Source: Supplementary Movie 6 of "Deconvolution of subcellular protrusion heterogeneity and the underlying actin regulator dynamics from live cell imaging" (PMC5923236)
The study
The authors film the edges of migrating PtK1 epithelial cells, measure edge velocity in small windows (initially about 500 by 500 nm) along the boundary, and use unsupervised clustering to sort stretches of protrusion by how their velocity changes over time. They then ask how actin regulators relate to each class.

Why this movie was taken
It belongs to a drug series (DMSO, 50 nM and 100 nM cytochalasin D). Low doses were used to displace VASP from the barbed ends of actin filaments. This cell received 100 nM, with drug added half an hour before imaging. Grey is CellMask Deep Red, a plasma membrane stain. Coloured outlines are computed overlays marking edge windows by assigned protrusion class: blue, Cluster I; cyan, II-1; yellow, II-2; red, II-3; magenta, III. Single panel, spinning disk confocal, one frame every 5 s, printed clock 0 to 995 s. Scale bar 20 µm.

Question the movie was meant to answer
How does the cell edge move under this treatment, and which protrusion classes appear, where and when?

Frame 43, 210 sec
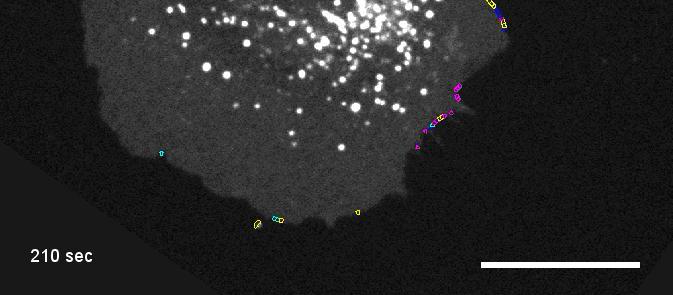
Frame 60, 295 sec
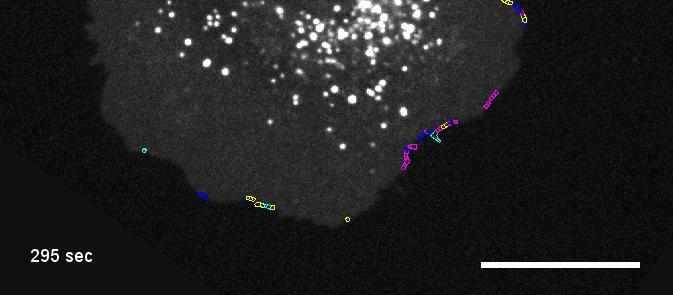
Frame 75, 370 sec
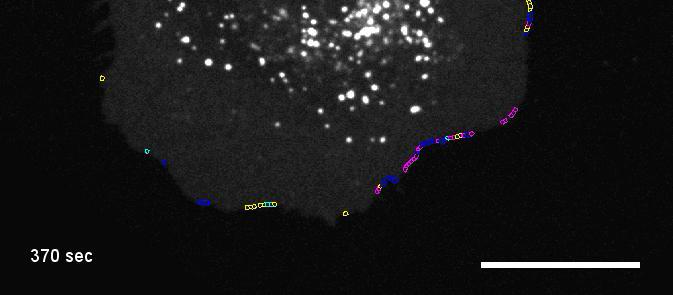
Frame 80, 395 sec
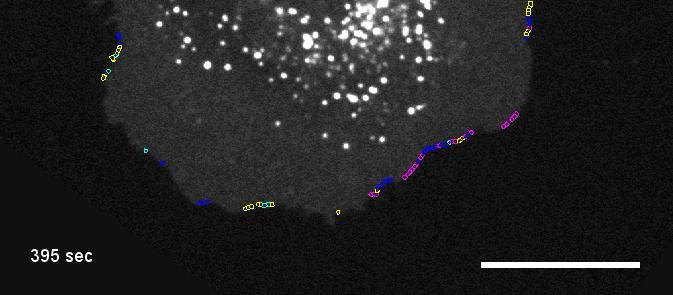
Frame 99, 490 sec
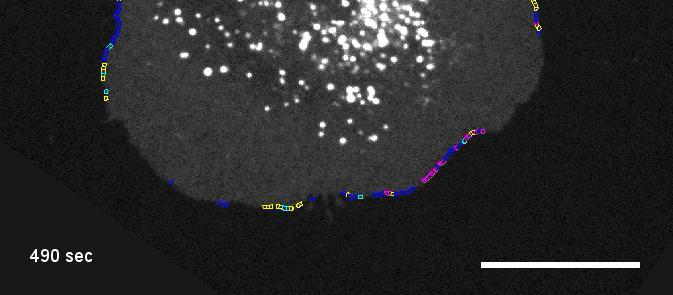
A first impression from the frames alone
One protrusion wave may travel along the edge from recess to lower notch. The frames show strong advance moving to the next stretch in sequence: recess (about 210-440 s), upper and middle flank (about 300-460 s), lower flank (about 400-490 s), lower front (about 545-585 s), tip and notch (about 585-680 s). The recess and flank stall or slip back behind it. Label onset runs the same way, from upper flank at 105 s to between the tip strands at 510-515 s. By eye this is roughly 20-25 µm of edge in 300-400 s, so a few µm per minute. Laterally travelling protrusions are known in other spreading and migrating cells. That this is one wave, propagating under 100 nM cytochalasin D with barbed ends partly blocked, is inference. The notes treat each site as a local contest. A wave would imply lateral coupling through branching, Rac/PI3K signalling or adhesion.

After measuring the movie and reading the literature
A protrusion front travels along one cell's edge
In one cell given a low dose of an actin-blocking drug, a single bout of outward edge movement passed sideways along about 30 µm of the margin at roughly 5 µm per minute, as lateral protrusion waves are already known to do in other motile cells.

What could not be tested comes first. The stain shows membrane only, so whether branching, Rac or adhesion couples neighbouring edge is unknown, and there is one cell per condition. The hardest statistical test was also only marginally passed.

The first reader saw protrusion pass from one stretch of margin to the next. In this cell that is right. The velocity map has one diagonal ridge, from the recess and upper flank at about 290 s to the notch beside the tip at about 665 s, some 30 µm at 4.8 µm/min. Lag between windows grows steadily with separation, and shuffled window orders never gave as strong a line, though with 8 µm blocks the margin was small. Radial coordinates and instantaneous normal velocity agree. The vesicles hardly turned, which excludes rotation. The authors' labels appear in the same order, at a slower 3.0 µm/min. Sites along the path had been retracting and then advanced 2.5-8 µm.

Could this be local events in a lucky order? A surrogate map with the same spatial and temporal spectrum but no preferred direction matches the cell's best line at 16 µm, and is only just beaten at 24 and 32 µm. The ridge also thins near 31 µm, and the retraction before it moves in steps. On the other side, distance predicts timing better than the preceding retraction does, and the delay from retraction to protrusion varies from 155 to 405 s. I put true propagation at about 70%.

Is it tied to the drug? Diagonal fronts can be traced in 3 of 5 other movies (50 nM, DMSO, CK666), mostly at 4.4-5.7 µm/min, but the corridors were chosen by eye. Unguided, CK666 and CK689 reach p = 0.05 at 32 µm; 50 nM and DMSO do not. No dose effect, frequency or drug independence can be claimed.

The paper does not map this cell or discuss lateral waves in the passages found. Its cytochalasin figures are aligned to protrusion onset, removing lateral timing. It does show p-VASP loss and higher relative Arp3 at this dose, in other cells.

Travelling protrusion waves are known. The nearest paper I opened describes them in keratocytes on adhesive surfaces, and a likely closer study of this cell type could not be opened. What remains as new is one example at 100 nM cytochalasin D, with its speed: a new case of a known kind, of modest interest.

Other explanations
1. Local events that happen to fall in order, or refilling in the order of earlier retraction (about 25%). For: marginal surrogate result, trough in steps, peak time also correlates with trough time (rho 0.89), thin ridge. Against: delay from trough to peak varies from 155 to 405 s, so no fixed refractory delay; distance remains the better predictor; shuffles fall short.
2. Cell rotation or drift (under 2%). Against: vesicles turned -3.2 degrees over frames 41-141; frame shifts at most 0.4 px.
3. Coordinate artefact of a bulge crossing fixed normals (about 3%). Against: persists in radial and instantaneous-normal velocity.
4. Display scaling or overlay (under 1%). Per-frame thresholds, coloured pixels masked.
5. Front specific to the drug (about 5%). Guided fronts in DMSO and CK666 speak against it, but the DMSO cell fails the unguided test, so this is not settled.

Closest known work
- Nearest opened: PMC3086868. Keratocytes on strongly adhesive surfaces show travelling waves of protrusion in edge-velocity maps. Same: protrusion moving along the edge. Differs: fish keratocytes, adhesion varied, no cytochalasin. Left as new: an example in this epithelial line at 100 nM cytochalasin D, with its speed.
- PMC6091976 (opened): cites transverse wave propagation as a known mode of motility and lists Döbereiner 2006, "Lateral membrane waves constitute a universal dynamic pattern of motile cells" (not opened).
- Machacek and Danuser 2006, Biophys J (PMC1367294 tried, not available): from memory, transversal protrusion waves in this cell type, some splitting both ways. Probably the closest, but an untested lead.
- PMC3542403 review: tried, not available. PMC7380942: Rho GTPase waves, not opened, abstract start only.
Searches found no paper on lateral waves at low cytochalasin D; titles and abstracts of open papers only.

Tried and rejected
- Spectrum-preserving surrogates, whole-map search: 100 nM p 0.15, 0.05, 0.05 at 16, 24, 32 µm; 50 nM 0.70, 0.50, 0.20; DMSO 0.75, 0.65, 0.65; CK666 0.15, 0.20, 0.05; CK689 0.05, 0.10, 0.05. Floor 0.05, no correction for 15 tests. In DMSO the best line is in a broad early protrusion, not the traced front; the test asks for strength, so broad protrusion can win it.
- 16 µm slant screen: flagged 5 of 9 segments here, 6 of 9 at 50 nM, 5 of 12 DMSO, 7 of 12 CK666, 3 of 10 CK689, 1 of 16 untreated, many by small margins, 20 shuffles. One flag here belongs to a different, opposite-running early event.
- Claim that other movies independently confirm the wave: narrowed after a check.
- Global velocity maxima jump to another event beyond 44 µm.
- First Movie 2 segmentation failed for part of the frames and was redone.
- Outside speck for stage drift: too faint.

